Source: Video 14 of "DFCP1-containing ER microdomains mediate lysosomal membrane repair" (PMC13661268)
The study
The authors damage lysosomes in cultured human cells, mostly with the compound LLOMe, which rapidly and specifically damages lysosome membranes, and use live imaging to ask how DFCP1 behaves and what that depends on. DFCP1 is an ATPase with an ER-targeting domain and two FYVE domains that bind the lipid PI3P; it was already known from ER domains formed during starvation.

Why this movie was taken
It compares two versions of the protein. U2OS cells lacking their own DFCP1 stably express mEGFP-tagged full-length DFCP1 (left, "mEGFP-DFCP1") or a mutant without the ER-targeting region (right, "mEGFP-DFCP1-noER", called DFCP1ΔER in the paper). One channel is shown, in inverted grey: darker means more mEGFP. LLOMe (250 µM in the Methods) is added; the caption says this is indicated in the movie, but the exact time is not given here. Images every 20 s for 30 min; the printed clock appears to be min:s. DeltaVision OMX V4 microscope. Scale bars 5 µm.

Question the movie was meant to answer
Does the distribution of DFCP1 change after LLOMe, and does this depend on its ER-targeting region?

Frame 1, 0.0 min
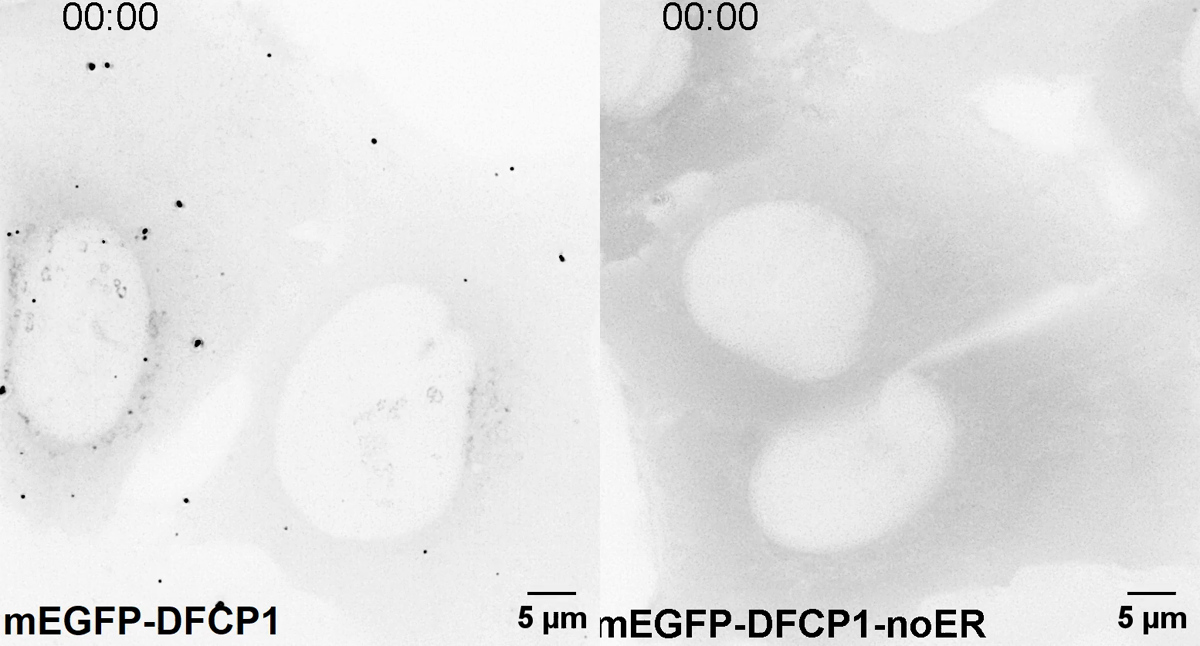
Lysosomes hold acid and hydrolases behind a single membrane, and when that membrane is breached the cell must repair it or clear the organelle, partly with help from ER contacts. DFCP1 could take part through two kinds of attachment: its ER-targeting region anchors it to ER membrane, while its two FYVE domains bind PI3P. In starved cells it is known to gather on PI3P-rich ER domains, the omegasomes that support autophagosome formation. LLOMe will damage the lysosomes, testing whether DFCP1 redistributes and whether PI3P binding suffices without the ER-targeting region. Because these cells lack their own DFCP1, the mutant cannot borrow a normal partner.

At the start, full-length DFCP1 is already partly on membranes. Over a weak cytoplasmic haze it marks small faint rings and curls around and across the nuclei, plus scattered, very intense dots. The curls are probably perinuclear ER or Golgi-associated membranes; the dots could be lipid droplets, pre-existing omegasomes or aggregates, and one channel cannot separate these. DFCP1ΔER instead spreads almost evenly through the cytoplasm and is depleted from the nuclei, with hardly any discrete structures. So, at rest, PI3P binding alone does not visibly concentrate the mutant, and neither panel shows a widespread damage-like response.

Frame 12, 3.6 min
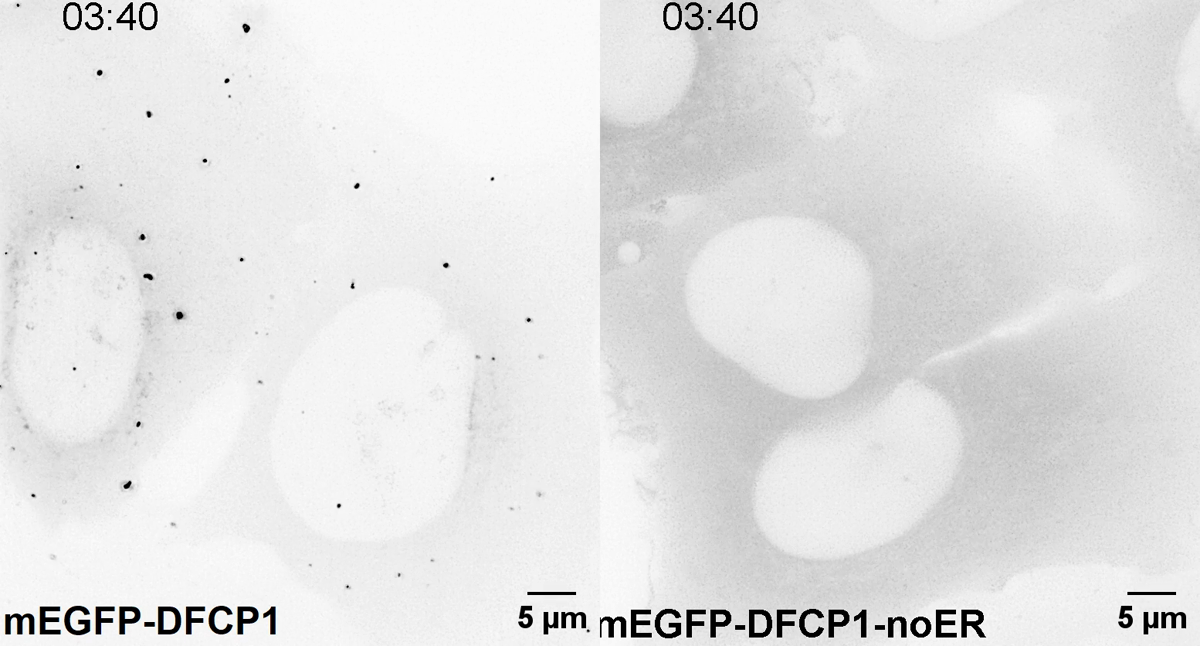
Neither DFCP1 version has yet made a damage-like redistribution. Full-length DFCP1 still sits in a weak haze with scattered intense dots, roughly as many as before, and no new population of rings or puncta has spread through the cytoplasm. The dots change position by micrometres over tens of seconds while the nuclei barely move. That suggests DFCP1 is carried on small mobile organelles, such as lipid droplets or vesicles, and argues against static aggregates.

The curls over and beside the nuclei persist until about 3 min, then look fainter at 3:40. DFCP1 has not necessarily left these membranes: nuclear outlines in the mutant cells sharpen at the same time, so a focus shift, perhaps from adding LLOMe, could explain the loss.

DFCP1ΔER stays diffuse and excluded from nuclei, so its FYVE domains still hold no visible pool on membranes. If LLOMe has just arrived, any DFCP1 response must lag behind it.

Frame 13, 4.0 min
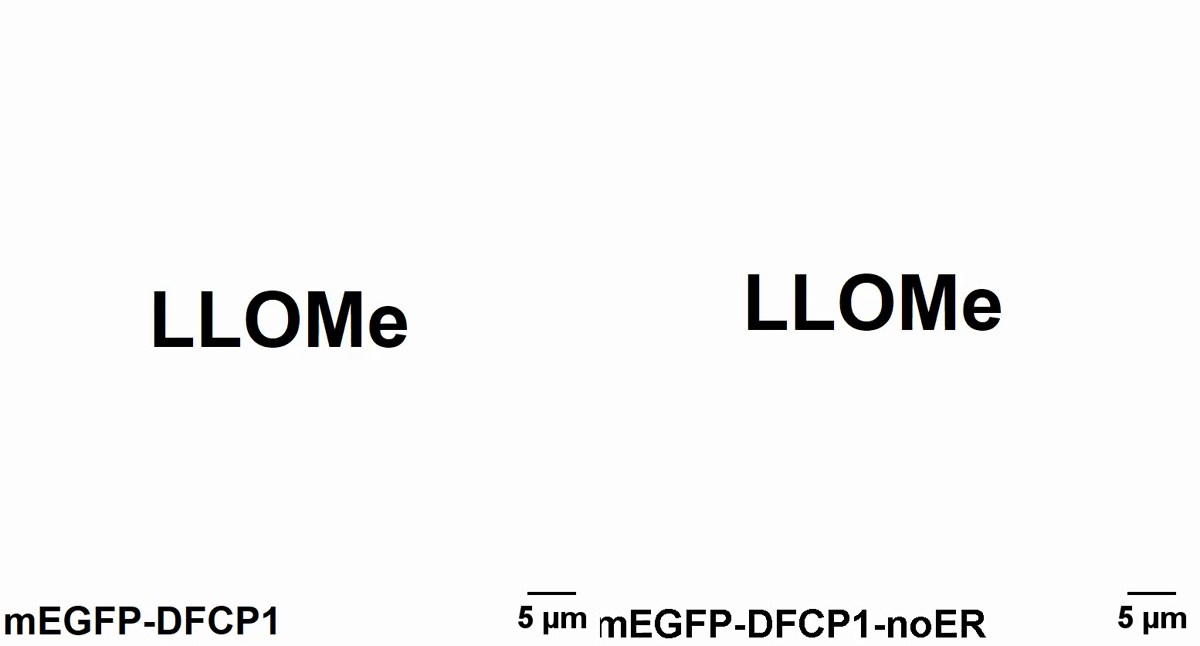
The cells now meet LLOMe: the marker card replaces the image in both panels just after 3:40, so nothing can be read about DFCP1 at this moment. It does fix the baseline. The mobile, intense DFCP1 dots and the diffuse DFCP1ΔER seen so far belong to undamaged cells, and the fading of the perinuclear curls by 3:40 came before the marked addition, so my suggestion that adding LLOMe shifted the focus is now less likely.

From other work, LLOMe enters lysosomes, where cathepsin C joins it into membrane-disrupting polymers. This confines the injury to lysosomes, and leakage usually begins within minutes. Calcium escape and altered membrane lipids then recruit repair machinery and ER contacts. If DFCP1 responds, new structures should appear after this point, beyond the pre-existing dots. If only the full-length protein responds, the ER-targeting region is probably needed; if both do, PI3P binding may suffice.

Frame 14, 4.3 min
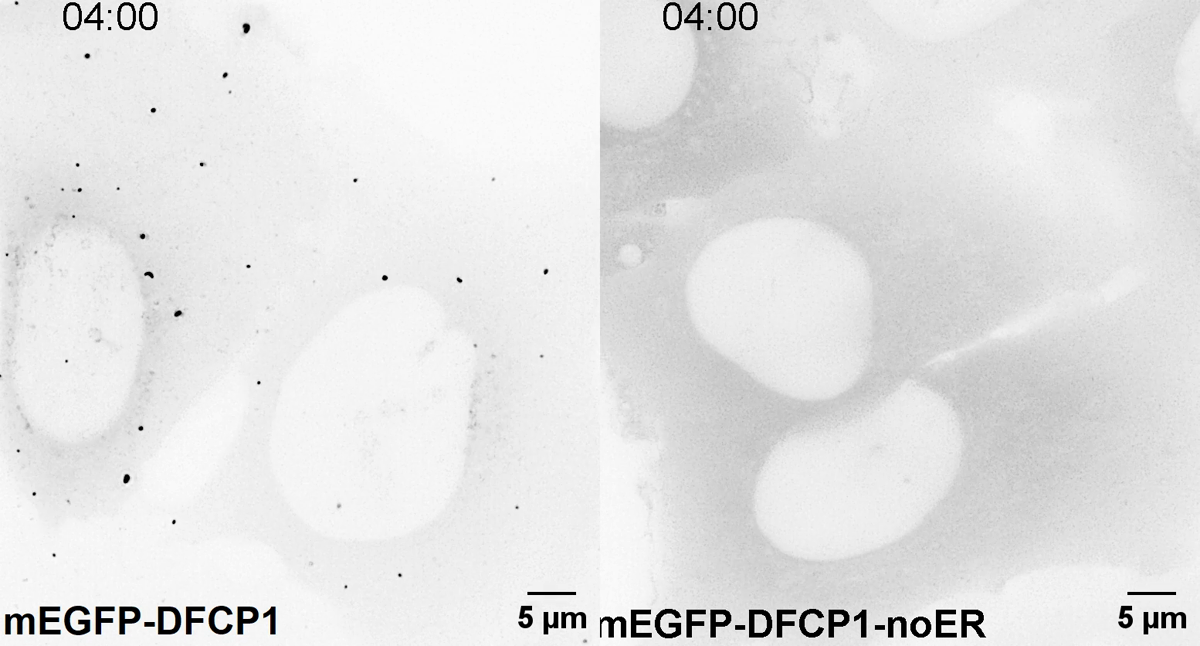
In the first view after LLOMe (printed clock 04:00, so at most about 20 s after the last view of the cells), DFCP1 has not visibly redistributed. Full-length DFCP1 keeps its weak cytoplasmic haze and scattered intense dots, with no new population of rings or puncta. A few dots beside the left nucleus are elongated or hooked, which could be neighbouring organelles touching or a DFCP1-coated membrane seen edge-on, but dots of this kind cannot be credited to damage. Faint curls remain over both nuclei, so DFCP1 has not fully left the perinuclear membranes.

DFCP1ΔER is still diffuse and excluded from the nuclei.

This lack of response is expected: LLOMe must first enter lysosomes and be polymerised by cathepsin C before membranes leak, and any lipid or ER-contact signal would come after that. It also suggests that adding the drug does not by itself disturb DFCP1, making this a useful zero point for both versions.

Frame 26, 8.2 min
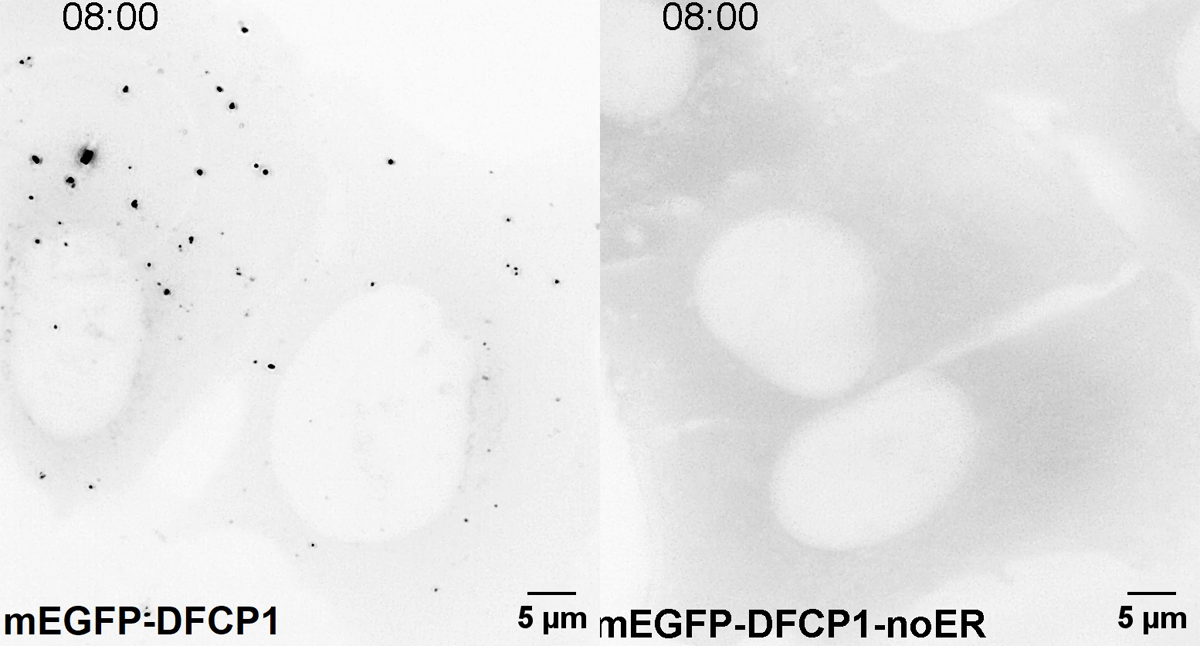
Full-length DFCP1 has begun to respond, about four minutes after LLOMe, but so far only in the left cell. Intense foci above and beside that nucleus rise from about 25 at 4:00 to 34 at 8:00, and their total area roughly doubles, mostly after 6:40. From 6:00 one irregular body enlarges to over a micrometre, probably by clustering or fusion of DFCP1-coated organelles, or by further recruitment. The right cell keeps only about ten foci, so the two cells do not respond in step.

From about 4:40, faint DFCP1 rings under a micrometre across also appear in the left cell's cytoplasm. They could be DFCP1-bearing ER wrapped around small organelles, possibly damaged lysosomes. Most fade abruptly at 6:40, together with the curls across the nucleus, while nuclear edges soften in the mutant cells. A focus step therefore probably hid them, and their loss should not be read as DFCP1 release. Focus may have brought some dots into view too.

DFCP1ΔER remains diffuse, with no lasting new puncta. The contrast fits a need for ER targeting, but the mutant was already diffuse before damage, so this is not yet decisive.

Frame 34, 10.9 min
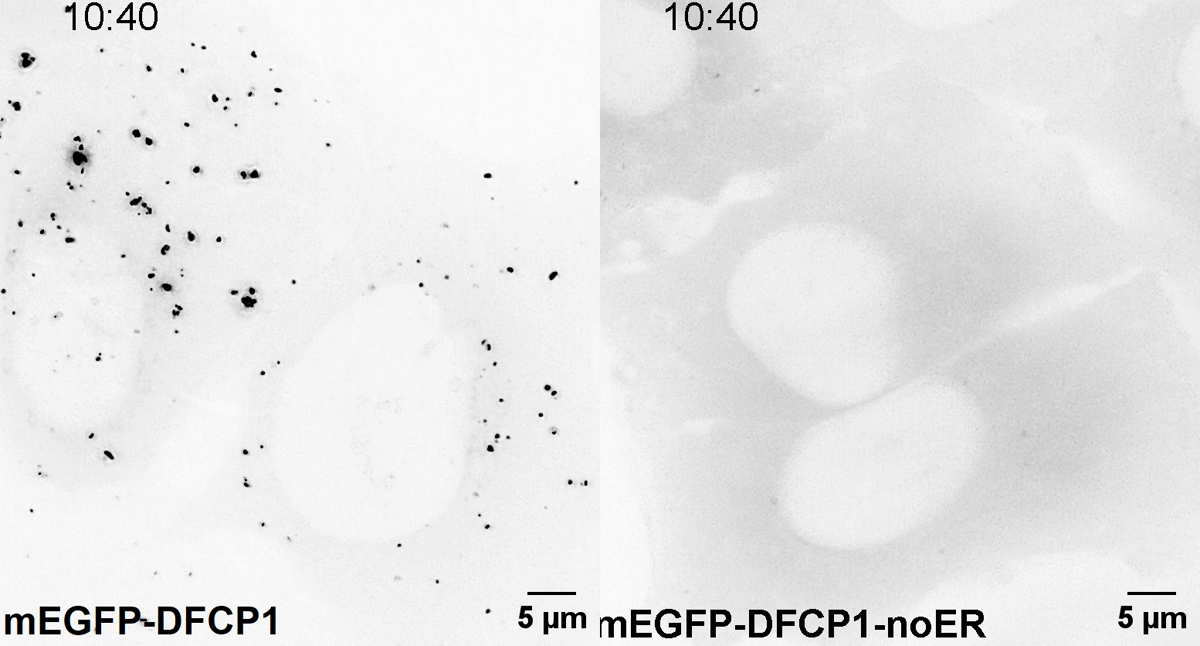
Full-length DFCP1 is now clearly gathering into foci, up to six to seven minutes after LLOMe, and the response has spread to both cells. Between 8:00 and 10:40 intense foci rise from about 34 to 75 in the left cell and from about 12 to 32 in the right, without a pause. They include the far side of the right nucleus, where DFCP1 was sparse and faint at 8:00. Between the two nuclei, a few weak specks grow into a tight multi-lobed cluster by 10:40.

Growth at tracked sites makes focus drift an unlikely main cause. DFCP1 is probably being recruited onto sites where damage has altered membrane lipids, perhaps PI3P-rich ER–lysosome contacts, while neighbouring foci also move together. Where it comes from cannot be read here: the full-length haze has faded by about a quarter since the start, but so has that of DFCP1ΔER, as bleaching would produce. The delay fits LLOMe having to act inside lysosomes first, but lysosomes are not marked.

DFCP1ΔER stays overwhelmingly diffuse; the few faint specks in the neighbouring cell are not a comparable response. Its FYVE domains alone therefore do not support this early assembly, strengthening the case for ER targeting.

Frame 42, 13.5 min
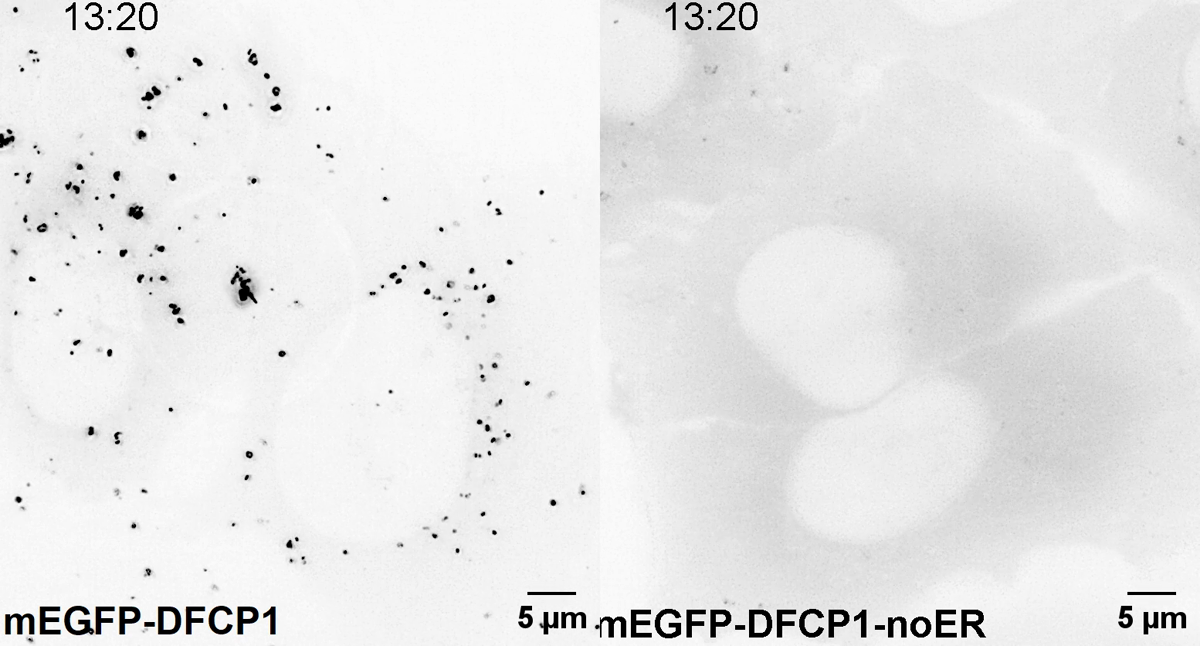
Full-length DFCP1 keeps gathering into foci, seven to nine minutes after LLOMe, and the right cell is now catching up. Its intense foci double from about 32 to 62 between 10:40 and 13:20, filling in from about 11:20 along the upper and far sides of the nucleus, then beneath it. The left cell gains little after 12:00, when it already holds about 85 foci. The two cells therefore follow the same course with the right one behind, perhaps because drug uptake or lysosome damage differs between them.

Several foci in the left cell resolve as small rings, so DFCP1 probably coats the surface of organelles or lies in ER wrapped around them. In another movie of this study, DFCP1 partly encircles a LAMP1-marked body, which fits damaged lysosomes here, though these remain unmarked.

DFCP1-bearing structures also rearrange. The cluster between the nuclei grows into an elongated, many-lobed body, and a string of foci in the left cell compacts by 12:20. The large body seen earlier breaks into smaller foci by 11:40, which favours reversible clustering over fusion, unless part of it left focus.

DFCP1ΔER stays diffuse in the two central cells. Slightly more faint specks appear in neighbouring cells, so PI3P binding may allow weak recruitment, but ER targeting still seems needed for robust assembly.

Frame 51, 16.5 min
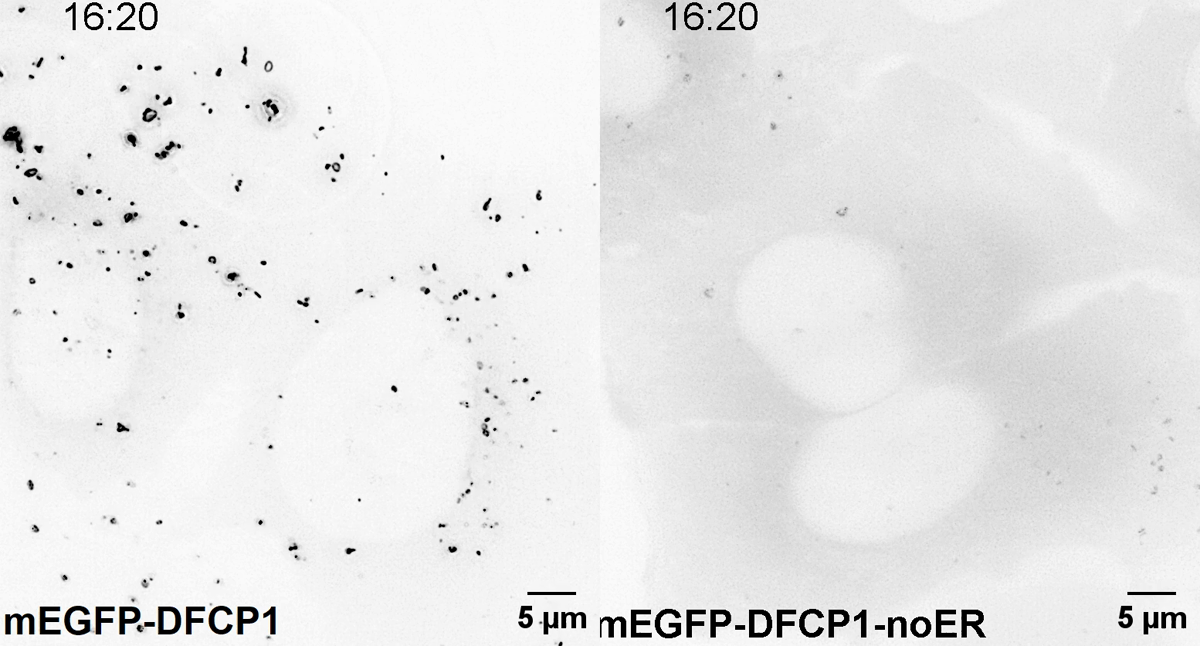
Full-length DFCP1 has shifted from adding foci to remodelling those it has, about 12 minutes after LLOMe. Numbers roughly level off, and some foci beside the right nucleus turn paler. Others open into clear rings up to about a micrometre across, strengthening the idea that DFCP1 coats or surrounds organelles. Their size may reflect swollen, damaged lysosomes or growing DFCP1-bearing ER domains.

The cluster between the nuclei loosens from 14:20 and is largely gone by 16:20, while clusters at the left cell's outer side enlarge. A short, DFCP1-positive tubule projects from it until 15:40, and a thin remnant persists, so DFCP1 can also lie on tubular membrane, perhaps ER or an organelle-derived tubule. Dispersal supports reversible clustering, though some parts may have left focus.

DFCP1ΔER now forms a few faint specks and small rings in the central field, beside the upper nucleus and farther out beyond the lower one, from about 15:00. PI3P binding therefore probably permits late, weak recruitment, while ER targeting makes it faster and stronger, rather than being strictly required.

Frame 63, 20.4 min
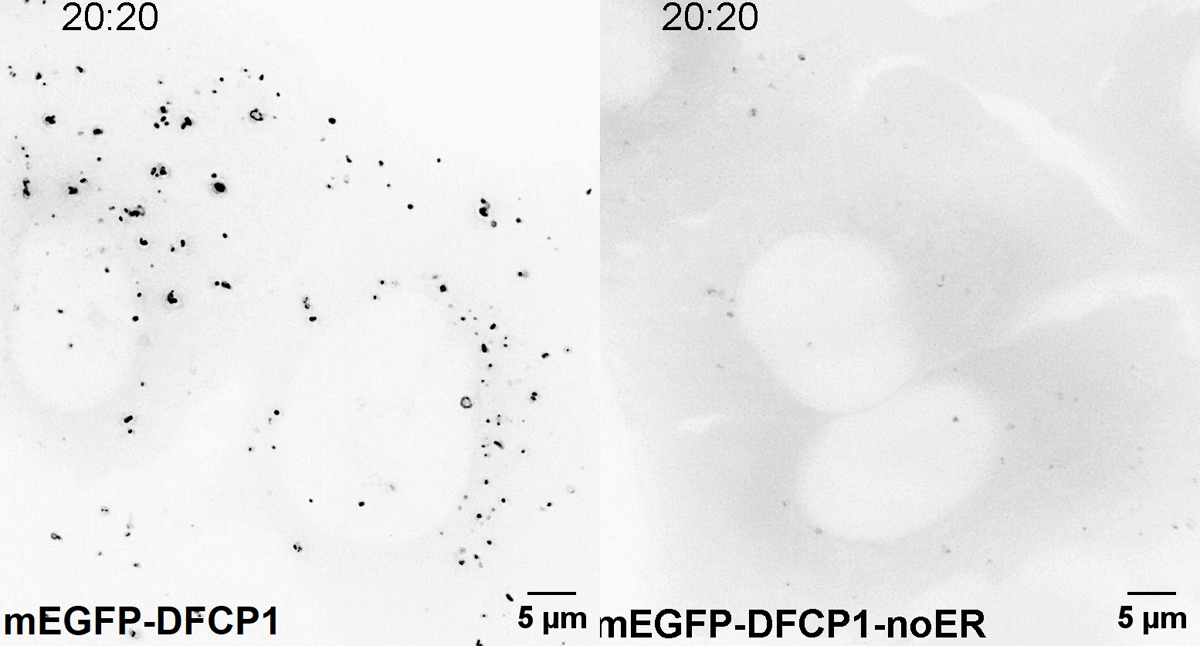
Full-length DFCP1 is already declining in the left cell, 12 to 16 minutes after LLOMe, while the right cell holds a plateau. Intense foci in the left cell fall from about 86 to 65 between 16:20 and 20:20 and their total area drops by about a third. The right cell keeps roughly 55–65. The left cell, which responded first, is thus also the first to turn over its sites. The haze barely fades in these minutes, so bleaching is not the main cause, though some foci may have left focus.

The left cell also rearranges what remains. Its large outer cluster breaks into separate foci and rings by 17:40, while above and beside its nucleus smaller foci meet and pack into compact bodies around 18:20–19:00. Assembly and dispersal in the same cell support reversible gathering of DFCP1-bearing organelles, probably by transport. A ring beside the right nucleus at 20:20 shows that DFCP1 still marks organelle surfaces or closely apposed ER. Foci there look dense again from 17:40, so their earlier paling was probably not lasting release of DFCP1.

DFCP1ΔER reaches its own weak peak. Faint specks in the central cells rise to about 40 at 17:40–19:00, then fall back to about 30, and a small ring near the upper nucleus persists for several minutes before it is lost by 20:20. The mutant can therefore join membranes, later and far more weakly than the full-length protein, and the pool does not last.

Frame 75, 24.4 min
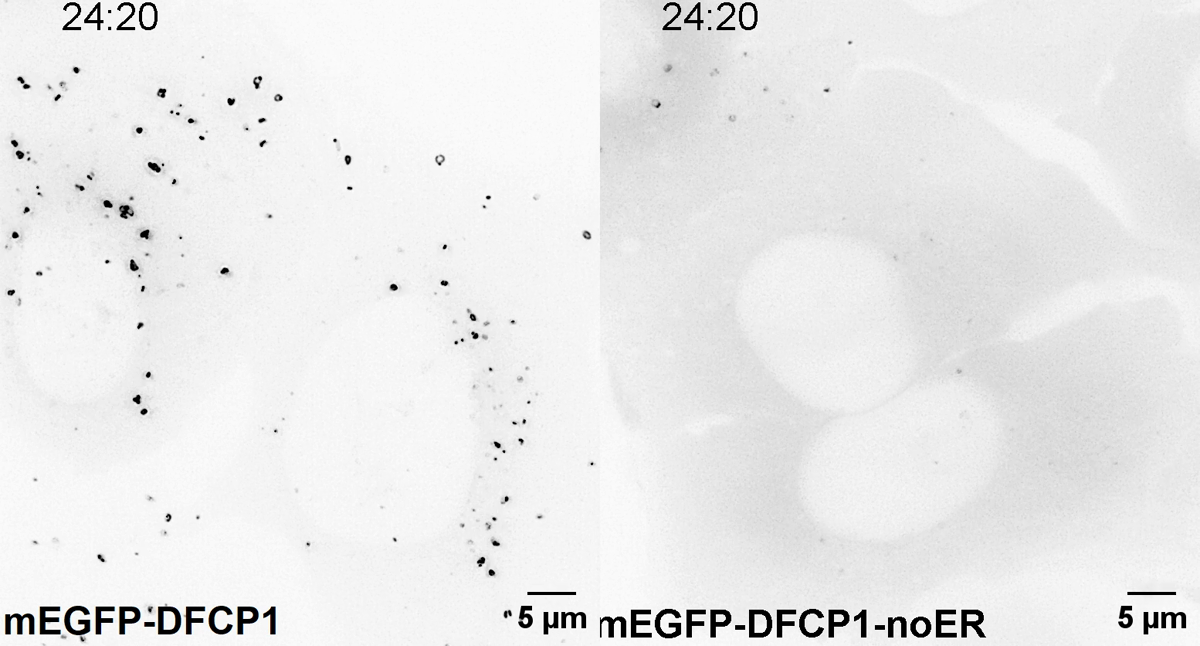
The right cell now follows the left into decline, 16 to 20 minutes after LLOMe. Intense full-length DFCP1 foci there fall from about 56 to 41 and many beside the nucleus look paler by 24:20, while the left cell, which thinned earlier, holds steady at about 60.

One ring next to the right nucleus shows a single site in detail. It widens from about 1 µm at 20:20 to 1.5 µm at 22:00 without a net loss of total DFCP1 signal, apart from a brief dip. It then reaches 1.9 µm at 23:20 as its rim pales. DFCP1 therefore first spreads over an expanding membrane, probably with some loss late on. In the last minute the ring turns patchy and smaller, shifts, and is gone at 24:20. That could be release, collapse or loss from the focal plane. A swollen damaged lysosome losing its PI3P and an omegasome-like ER ring would both fit the widening.

In the left cell, a cluster at the nuclear edge compacts until about 23:40 and foci line that edge, while two larger bodies farther out shrink after 22:20. DFCP1 sites may therefore be moving inward as well as turning over.

DFCP1ΔER has lost most of its specks in the central cells, but the neighbouring cell now holds slightly more specks and small rings. Membrane binding without the ER-targeting region is thus possible, but weak and variable between cells.

